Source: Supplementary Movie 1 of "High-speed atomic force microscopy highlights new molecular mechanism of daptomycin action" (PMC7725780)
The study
The authors use high-speed atomic force microscopy (HS-AFM), which scans a surface with a fine tip and needs no label, to film how the lipopeptide antibiotic daptomycin acts on membranes. They compare this with electron and optical microscopy of Bacillus subtilis and lipid vesicles.

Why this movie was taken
It covers the first minutes after a low daptomycin dose (0.6 µM, below the minimal inhibitory concentration). The sample is cell-free: a synthetic bilayer of the bacterial-type lipid POPG lying on mica, at 37 °C in buffer with 1.25 mM calcium. Only the upper leaflet is exposed to the drug. Single panel; the yellow scale shows height (full scale 4 nm, brighter presumably higher). White circles were added by the authors as guides to the eye around objects they could identify. Full image 90 nm x 65 nm, 256 x 180 pixels, 33 ms per frame. The printed clock runs from 0.000 to 0.528 s, counted within the clip, not from drug addition. Scale bar 20 nm.

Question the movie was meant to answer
What, if anything, can be seen on the membrane surface soon after exposure to low daptomycin, and how does it behave from frame to frame?

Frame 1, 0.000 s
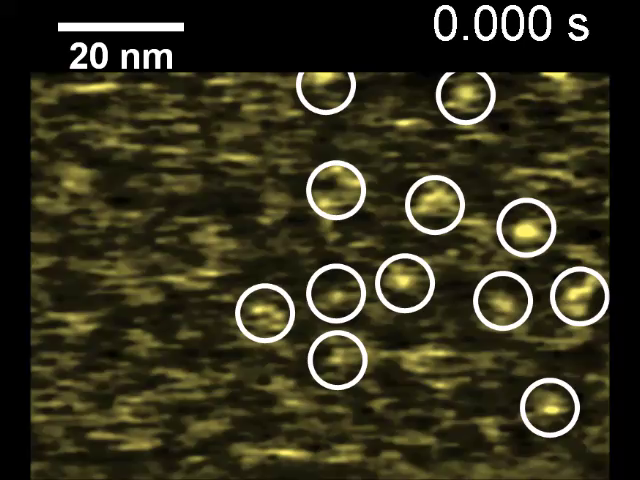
The exposed leaflet of this POPG bilayer has probably already taken up daptomycin, which sits as scattered small assemblies rather than as an even coat. Daptomycin is an acidic cyclic lipopeptide with a fatty acyl tail. Other work shows that calcium bridges it to phosphatidylglycerol, letting the tail insert among the lipid chains, and that bound molecules then oligomerise. POPG supplies that bacterial target here, with no proteins, cell wall or metabolism, so anything that forms must come from drug, calcium and lipid alone. At 37 °C POPG is fluid, and its lipids diffuse far too fast for the tip to resolve singly.

The authors circle twelve sites where the surface stands higher. The clearest are compact bumps about 4–5 nm across, while others are fainter or look split into two or three parts. A daptomycin monomer is only about 1.6 kDa, so these widths would suit small oligomers, though the tip broadens them. Between them the membrane is continuous, with no evident pore or hole. Much of its streaky texture is probably scan noise and lipid motion, so the weakest circled sites are not convincing in one frame. Persistence or movement together over the next 33 ms scans will test whether they are real particles.

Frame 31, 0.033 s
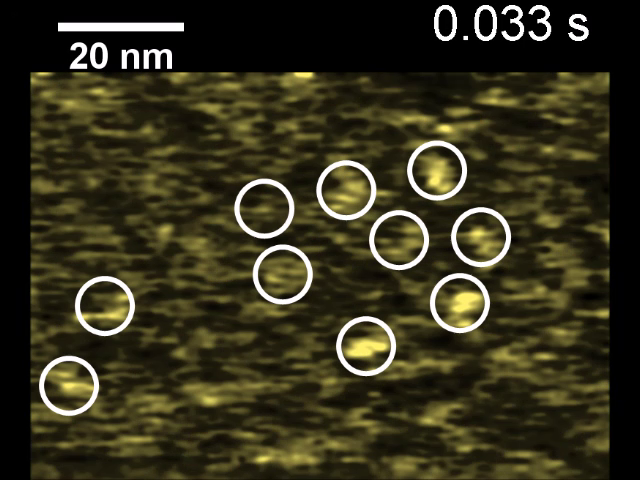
The raised objects on the POPG leaflet, probably small daptomycin oligomers, are mobile rather than anchored: almost none holds its place over 33 ms. Ten sites are circled now, against twelve, including two at the far left where none was marked before, while the top edge and lower right have lost theirs. Only one circle lies within about 2 nm of an old one. Six others have a possible partner 4–7 nm away, but neighbours lie only 10–17 nm apart, so identities cannot be followed.

The tip takes about 2–3 ms to cross a 5 nm bump, so a visible object must stay nearly still that long. A freely diffusing lipid or bound monomer would not. Oligomerisation, calcium bridging or drag from the mica could slow them, and movement during scanning could explain the split shapes. Arrival or detachment could equally change the pattern: in other model membranes daptomycin first binds the surface reversibly within milliseconds and inserts irreversibly only over minutes (PMC12129450). The faintest circle, left of centre, holds nothing higher than the surrounding texture. No lasting pore or growing aggregate is evident.

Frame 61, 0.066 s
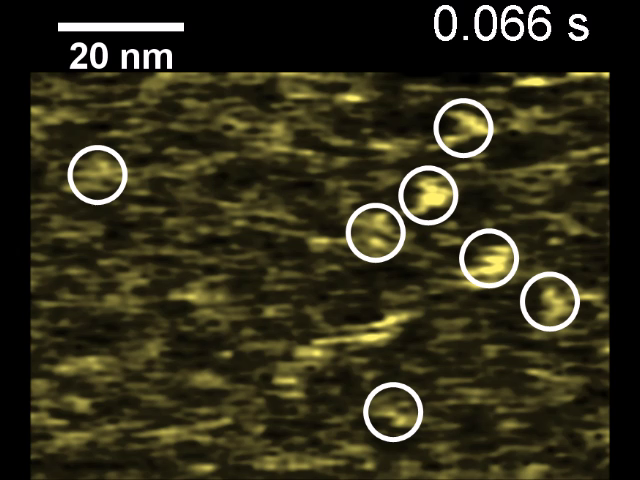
The bumps, probably daptomycin oligomers, keep rearranging on the POPG leaflet without growing into a larger aggregate or visibly opening the membrane. Only seven sites are circled now, down from ten. The two weakest mid-left sites and the far-left pair have no close successors, while one faint bump is newly marked at upper left. That drop could mean detachment, disassembly, or motion too fast to resolve, so it does not measure drug loss.

Three of the central sites lie about 4 nm from earlier ones. If these are the same particles, they diffuse orders of magnitude more slowly than free lipids, which would typically leave this field within 33 ms. That fits slow, multi-molecule assemblies, though chance pairing remains possible.

Near the bright bump at lower centre, now gone, lies an uncircled slanted pair of thin ridges roughly 15 nm long. A particle sliding or pushed by the tip as successive lines were scanned could produce this, so it need not be a daptomycin filament.

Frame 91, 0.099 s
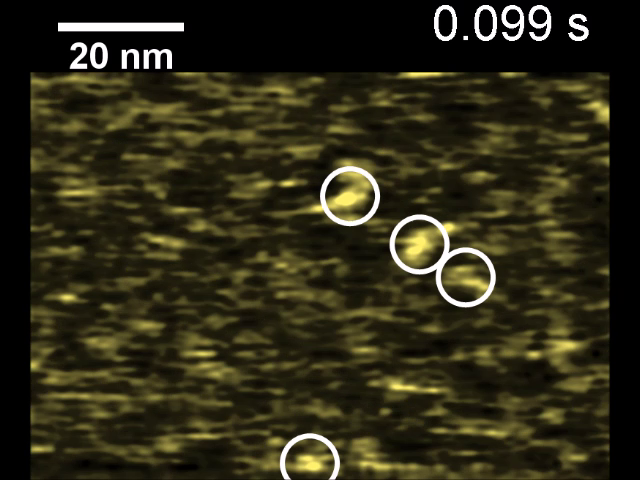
The probable daptomycin oligomers turn over or move again within one scan, and only four sites are circled now, down from seven. All three circled today in the middle of the field have an earlier site about 5–8 nm away, so slow drift of surviving assemblies is plausible. However, the middle one lies almost equally close to two earlier bumps, so no track is secure. The site cut off by the lower edge is about 15 nm from its nearest predecessor and may be a new arrival.

The marked count has gone from 12 to 10, 7 and 4 in 0.1 s, but mostly by losing faint sites: marked bumps that stand clearly above the background texture fall only from about five or six to four, and the tallest number three in every scan. A few uncircled patches are as high as the weakest circled one. The leaflet is therefore probably not being cleared of drug; faint or fast particles are simply marked less often. Two neighbours about 9 nm apart remain separate, so nothing shows fusion.

The slanted ridge pair has vanished, which argues against a stable filament and fits the earlier idea of something moving under the tip. The leaflet shows no lasting hole where bumps disappeared.

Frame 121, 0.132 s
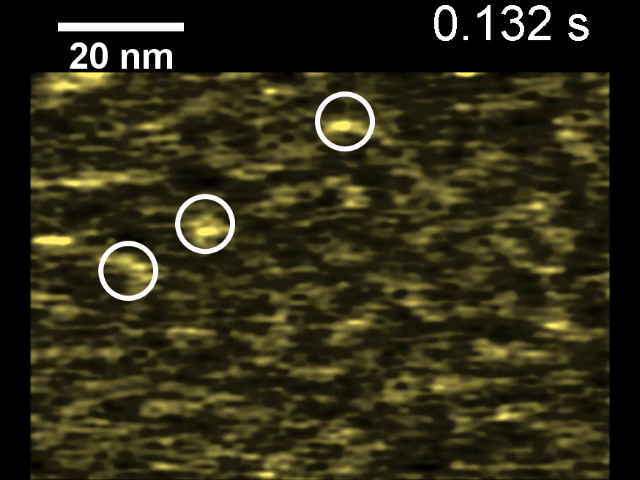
The probable daptomycin oligomers again fail to persist for one scan: the POPG leaflet has lost all four circled bumps, and three are now marked at other sites. The uppermost lies about 12 nm from its nearest predecessor, but the other two are roughly 24 and 37 nm from theirs. This weakens my suggestion of slow drift through the middle of the field. Faster hops, fresh binding from solution, or assembly from mobile monomers too fast to image could each explain it.

Even a 12 nm step would imply diffusion near 0.001 µm²/s, still far below that of free lipid, so a true track would suit a multi-molecule complex. A faint uncircled patch lies within about 1 nm of the former upper central bump; it could be a diminished remnant, but hardly exceeds the background.

Marked objects now number 12, 10, 7, 4 and 3, yet equally bright uncircled streaks at the left edge show how selective that count is. No stable cluster or lasting pore has formed.

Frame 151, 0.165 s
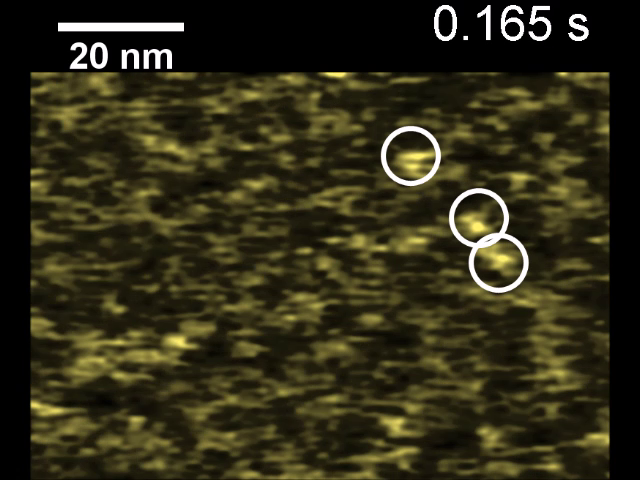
The probable daptomycin oligomers on the POPG leaflet have rearranged again, but the marked number holds at three, which argues against reading the earlier fall as steady loss of drug. The uppermost bump lies about 12–13 nm from its nearest predecessor, much like the step before it. One slow particle could therefore have moved twice, though two matching distances do not make a track.

The other two have no circled predecessor within 25 nm, so they may have bound or assembled there, or grown from fainter objects nearby. They sit only about 7 nm apart, with a dimmer gap between. Two oligomers meeting could look like this, but the tip reaches the second only about 3 ms after the first, so one particle hopping along with the scan could appear twice. Fusion is not shown.

Both left-hand bumps are gone, yet an uncircled raised patch about 14 nm from one could be its successor. No lasting pore is evident.

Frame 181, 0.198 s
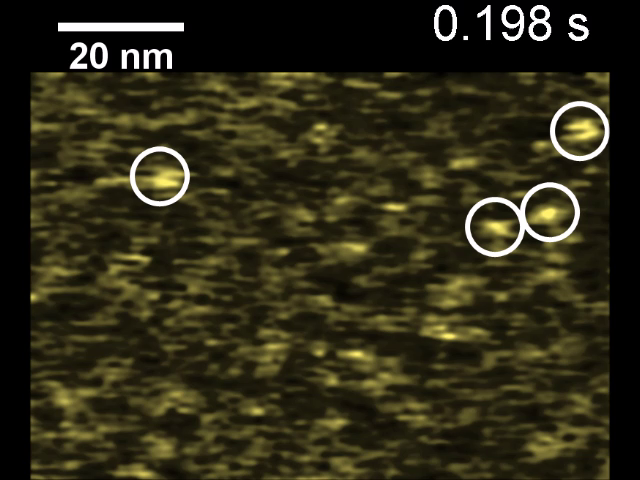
The probable daptomycin oligomers keep exchanging positions on the POPG leaflet, but a close pair has survived, or been replaced by a similar one. One bump now sits about 3–4 nm from the upper member of the previous pair, with a neighbour about 8–9 nm away. If both bumps survived, one barely moved while the other shifted about 10 nm. The swap is also possible, since the nearer bump lies only about 5 nm from the old lower member.

These two now partly share scan lines, so a single particle hopping ahead of the tip is a poor explanation for today's pair; two objects are likelier. They remain separate, which shows proximity but not assembly into a larger oligomer.

The earlier uppermost bump is gone. Two others have no near circled predecessor: the one at far left is about 40 nm from any, the one near the right edge about 23 nm. Binding, rapid diffusion or edge entry could explain them. Four sites are marked, and no lasting pore is evident.

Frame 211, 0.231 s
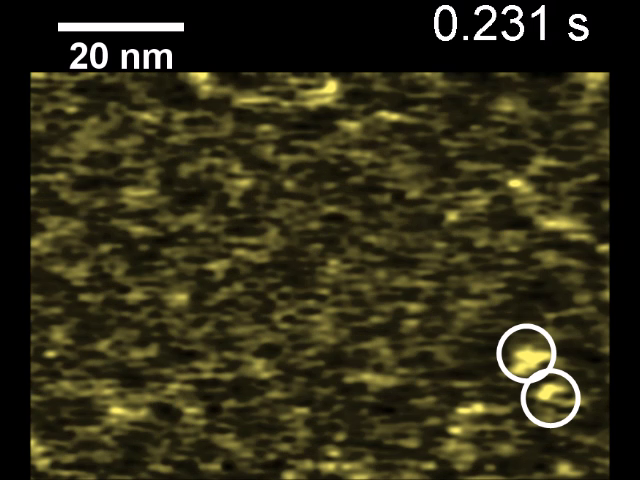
The probable daptomycin oligomers have redistributed again, leaving only two marked bumps on the POPG leaflet, both toward the lower right corner. They are among the clearest so far. The upper one is lobed and about 6 nm wide, so it may be a larger oligomer, two small ones in contact, or one particle moving under the tip. The bumps lie about 6 nm apart with a dip between them, so fusion is still not shown. Since they occupy different scan lines, one hopping particle could again appear twice.

The leaflet is not as empty as two circles suggest. An uncircled hooked ridge at the top edge is about as high as the marked bumps, although the first scan lines often look raised, and several shorter patches stand out elsewhere. The low count therefore does not mean that drug has left.

The previous close pair would have had to travel over 20 nm together to become this one. I think that is less likely than new binding or local assembly, particularly as an uncircled ridge lies about 2–3 nm from one former member and could be its remnant. The left-hand and upper-right bumps have no clear nearby successors, and no lasting pore marks their sites.

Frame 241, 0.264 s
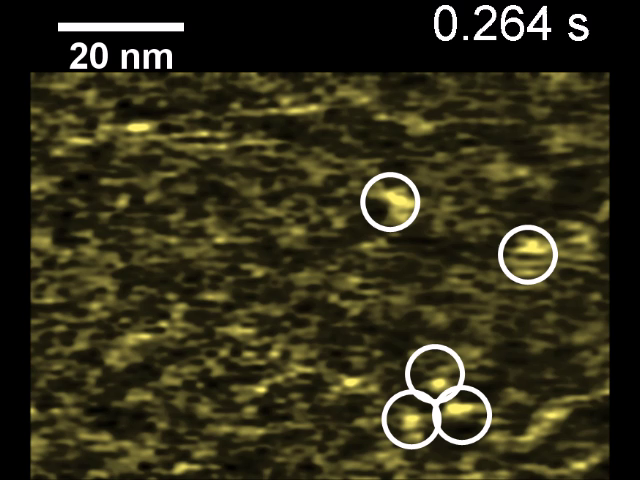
The probable daptomycin oligomers have rearranged into a looser but larger gathering: three bumps now lie about 5–8 nm apart near the lower edge, with dips between them. They could be separate oligomers meeting, or parts of an assembly coming together or coming apart; one frame cannot give the direction. The two lower members lie at nearly the same scan height, so one hopping particle is a poor explanation for the whole trio.

A distinct uncircled patch lay about 2 nm from the right-hand member, so that one may have been there already. The other two have nothing equally near: raised texture lies 6–9 nm off, as it does around most points on this leaflet. Their origin is open, whether by binding, local assembly or a long step from the former circled pair about 14 nm away. One of that pair may instead persist as an uncircled slanted ridge 3–4 nm from its old place.

Of two further bumps in the upper right half, the right-hand one lies about 6 nm from an uncircled ridge seen before; the uppermost has no clear predecessor. Five sites are marked against two, but unmarked objects were as prominent before, so this rise need not be new binding. A dark dip beside the uppermost bump is too brief to call a pore.

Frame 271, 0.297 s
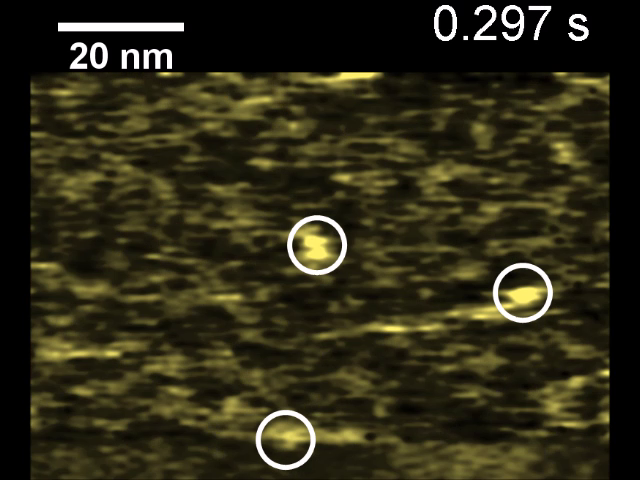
The probable daptomycin oligomers have dispersed or broken up rather than consolidating. The trio near the lower edge has no circled successor within about 20 nm, so that gathering was a brief encounter at most, not the start of a growing cluster.

Three sites are marked now. The right-hand bump lies about 7–8 nm from an earlier one, compatible with one surviving slow particle. The central bump is about 15 nm from its nearest circled predecessor, so new binding, assembly or a long step fits equally well. It is compact, bright and pinched at the waist, perhaps two small oligomers touching or one shifting under the tip. The third is a weak, stretched feature of doubtful identity.

A thin, gently sloping ridge runs about 30 nm from beneath the right-hand bump. It spans only about 2 ms of scanning, so a particle swept sideways by the tip could draw it, as could a filament; persistence would help decide. The dark dip has not lasted, so a stable pore remains unsupported.

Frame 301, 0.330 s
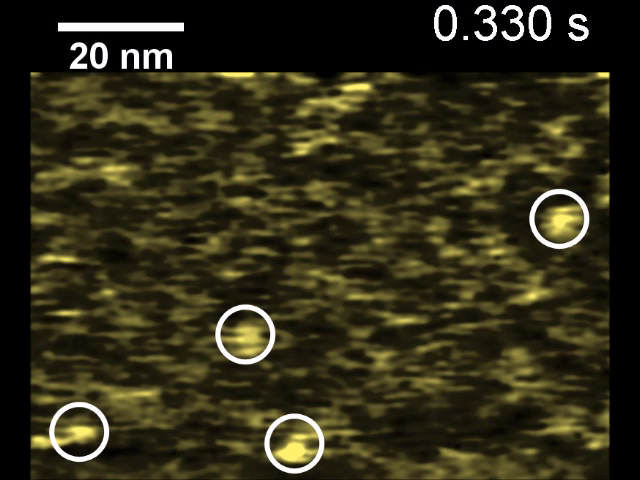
The probable daptomycin oligomers mostly change places again, but one near the lower edge may have persisted. A compact, bright bump now lies about 2–3 nm from the weak, stretched feature I called doubtful. That feature may therefore have been a real particle, caught moving or still assembling, although chance replacement remains possible.

The pinched central bump is gone; its nearest circled candidate is about 18 nm away, fainter and banded across successive scan lines, as if jittering under the tip. The right-hand bump has either moved about 13 nm to the newly marked site or shrunk, since a dim uncircled patch remains within about 2 nm of its old position. The lower-left bump has no circled predecessor within 30 nm, and raised material reaching the image edge beside it makes entry from outside plausible, alongside fresh binding.

The long sloping ridge has vanished, favouring a tip-dragged particle over a stable filament. Four sites are marked, well separated, with no growing cluster or lasting pore.

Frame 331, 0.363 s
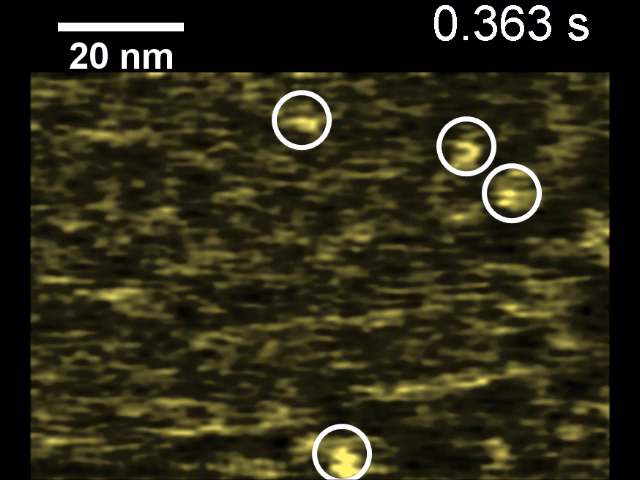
The probable daptomycin oligomers keep exchanging places, but one near the lower edge may now have lasted three scans. A bright, lobed bump lies about 8 nm from the compact one there before, which itself followed a weak feature 2–3 nm away. This is one of the better candidates for a surviving, slow assembly, though replacement remains possible.

The right-hand bump has either moved about 9 nm inward or shrunk into the uncircled patch 6 nm away at the edge. Its possible successor has a neighbour 10 nm off, hooked like an open ring; that could be a bent oligomer or a particle shifting between lines, and nothing shows it to be a pore. The topmost bump lies 4–6 nm from previously uncircled patches, so local assembly is plausible. The central and lower-left bumps have no close circled successors.

Another sloping ridge, nearly 30 nm long, has appeared and again spans about 2 ms of scanning; its recurrence suits dragged particles or scan disturbance as well as filaments. Four sites remain marked.

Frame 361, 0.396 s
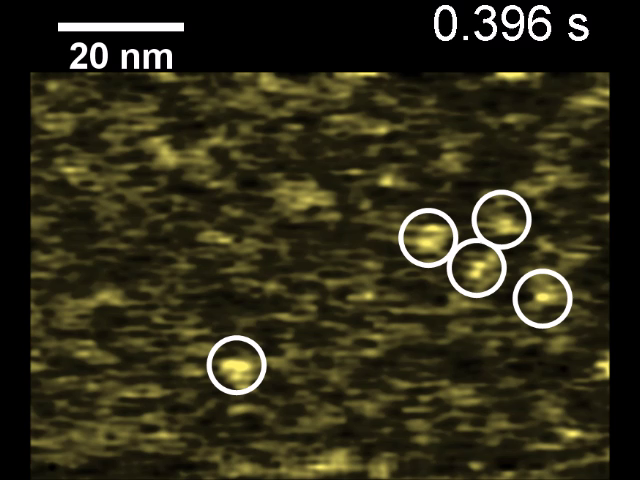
The probable daptomycin oligomers now form a loose group of four in the right half of the leaflet, with neighbours 8–12 nm apart and ordinary membrane between them. They are near one another but have not fused. Two of them partly share scan lines, so one particle hopping along with the tip cannot easily explain the whole group.

Its uppermost member lies about 4–5 nm from the earlier right-hand bump, making slow survival plausible. The other three lie 12–17 nm from any earlier circled bump, and what surrounded their places before was no more than the faint texture found almost anywhere. They may have arrived by longer steps, binding or local assembly, so convergence is not demonstrated. The hooked bump is gone, which favours a shifting particle or a transient oligomer over a stable ring.

The lobed lower-edge bump is no longer marked, yet a raised patch about as high as the weaker circled bumps lies within about 2 nm of its place. That assembly may therefore have held on for another scan. The bright lower-left bump has no circled predecessor within 20 nm, so binding, assembly or a long step is possible. The sloping ridge has vanished too, again arguing against a stable filament. No lasting pore is evident.

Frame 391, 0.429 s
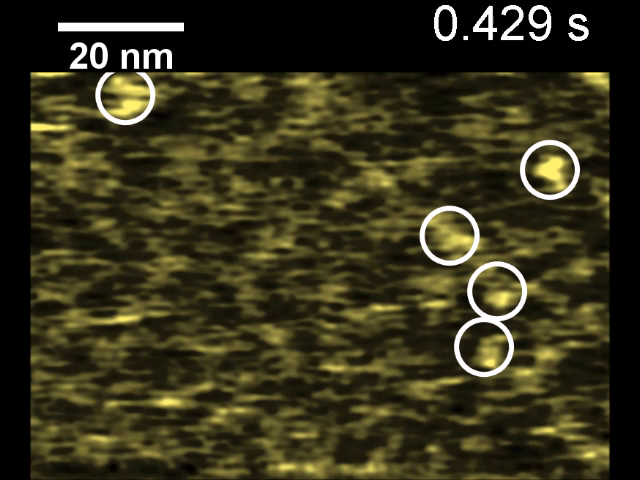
The probable daptomycin oligomers in the right half of the leaflet have stayed in the same neighbourhood, but the group has loosened rather than fused. Four bumps still lie there, and each can be given a predecessor. Two need steps of only about 3–6 nm, closer than unrelated bumps would usually fall, so these may be slow assemblies that survived one scan. The other two need about 11–13 nm, no better than chance among so many neighbours; new binding, assembly or disassembly would look similar. The spread to spacings of about 9–19 nm gives no sign of strong attraction holding them together.

The upper right bump is now the brightest of the four and is notched or lobed, about 5–6 nm across. It may be a larger oligomer or two small ones touching, but a single frame cannot separate growth from a particle caught more fully by the tip.

The lower-left bump has no circled successor. A bump close to the top edge may have entered from outside or bound there; the first lines of most scans also look raised, though this one reaches several nanometres into the field. Five sites remain marked, and no lasting pore is evident.

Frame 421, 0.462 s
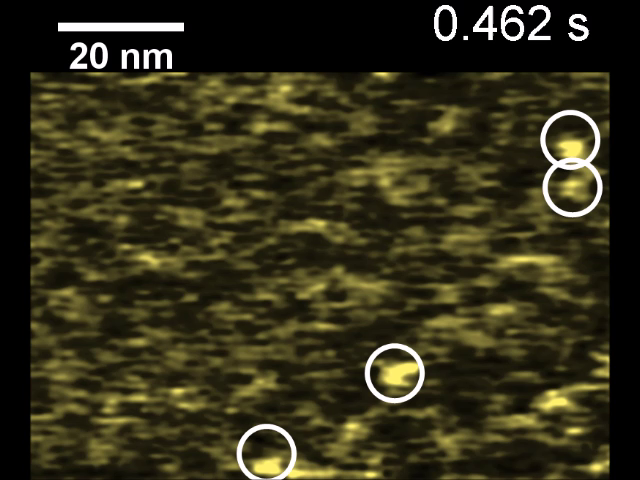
The upper right assembly of probable daptomycin may have come apart. Where one bright, notched bump stood, two smaller ones now lie about 6 nm apart, each roughly 4–5 nm from its old position. That fits my earlier idea of two small oligomers touching, and would make the contact weak and reversible. However, the two are scanned about 3 ms apart, so one hopping particle could appear twice, and a new neighbour could have bound or moved in.

The rest of the right-hand group has dissolved, which weakens the case for several slow survivors. Their former places are now hardly higher than the surrounding texture, so they left or broke up rather than shrinking on the spot. The bright, notched bump at lower centre lies about 15 nm from its nearest circled predecessor, so a long step or fresh assembly is possible. The lower-edge bump sits beside raised material already present there, favouring local assembly or edge entry.

Four sites are marked, though an uncircled lower-right patch is comparably bright. No lasting pore is evident.

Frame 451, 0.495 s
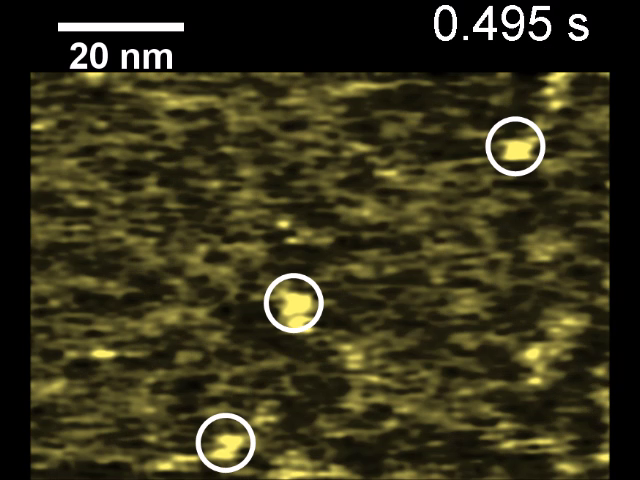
The upper right pair of probable daptomycin oligomers has not stayed together. One compact bump remains, about 8–9 nm from the brighter former member and 10–11 nm from the dimmer one, and both old places are empty. The partner may have detached, broken up or moved off. Uncircled raised material near the top edge, about 9–12 nm from the old pair's brighter member, is a possible successor, but most scans start with raised streaks there. Separation would fit weak, reversible contact, but merging into the single bump cannot be excluded.

The lower-edge bump has a possible successor about 7 nm away, a plausible slow step. The central bump is about 20 nm from its nearest circled predecessor, so binding or assembly there is at least as likely as travel. It is about 5–6 nm across with a lobe set off by a thin dip, which may mean touching oligomers or a shift between scan lines.

An uncircled, drawn-out patch again stands high at lower right, about 8 nm from the comparable one seen there before, so another mobile object may be present outside the three marked sites. The lost lower-centre bump has no clear successor. No growing cluster or lasting pore is evident.

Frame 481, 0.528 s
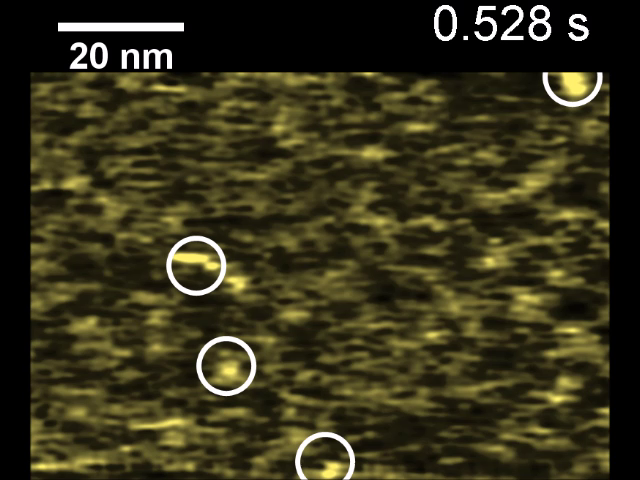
The probable daptomycin oligomers reshuffle once more, and none of the four marked sites lies within 10 nm of an earlier marked bump. The top-edge bump is about 3–4 nm from raised material uncircled last time. That is compatible with the earlier pair having separated, but entry from outside is equally possible and the first scan lines often look raised, so it does not settle separation against merging. The compact upper-right bump has no close successor.

The left-hand object is a sliver only about four scan lines (under 1 ms) deep, with steps trailing toward the lower right. One particle moving several nanometres while being scanned would draw this; a short chain is less likely, as earlier ridges did not last. The place of the lost central bump is back to background height, so that bump moved, detached or broke up rather than shrinking visibly. The lower-left bump lies about 12 nm from its nearest circled predecessor and the lower-edge one about 17 nm, so their origins are open.

Four sites are marked. After the initial fall the marked count has stayed at two to five, and the clearest bumps have been similarly few in almost every scan. Over this half second, low-dose daptomycin probably forms small, mobile assemblies that rarely stay in place for 33 ms, with no growing cluster or lasting pore seen.

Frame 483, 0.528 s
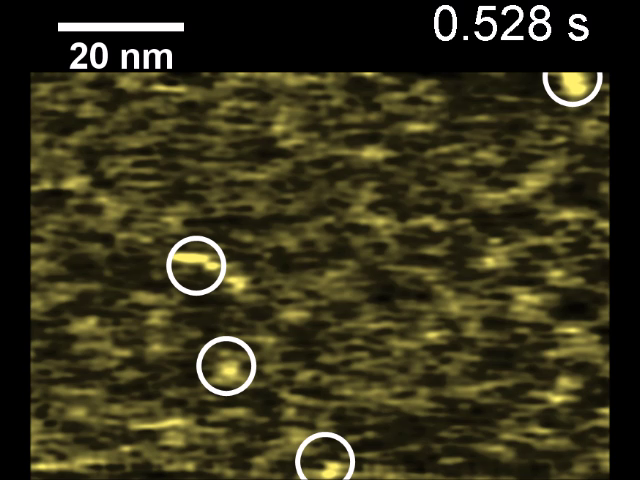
The daptomycin-treated POPG leaflet reveals nothing new here, because this is the same scan held on screen. The clock still reads 0.528 s, and all four circled bumps and even the fine background texture match. Every earlier 33 ms step rearranged both, so this stillness does not mean the probable oligomers have settled, bound the mica or become stable.

Across the recorded half second, a marked bump fell within 5 nm of one in the scan before about twelve times in seventy, where shuffled scan order gives about six. A few slow assemblies therefore probably do persist from scan to scan, but about half of such matches are expected by chance and most bumps cannot be followed. The rest may diffuse quickly, detach or disassemble; these would look alike. Their identity as daptomycin oligomers also remains an inference, since the clip includes no drug-free membrane for comparison. What the clip supports is small, transiently visible objects on a leaflet with no growing cluster or lasting pore; it does not exclude slower changes later.

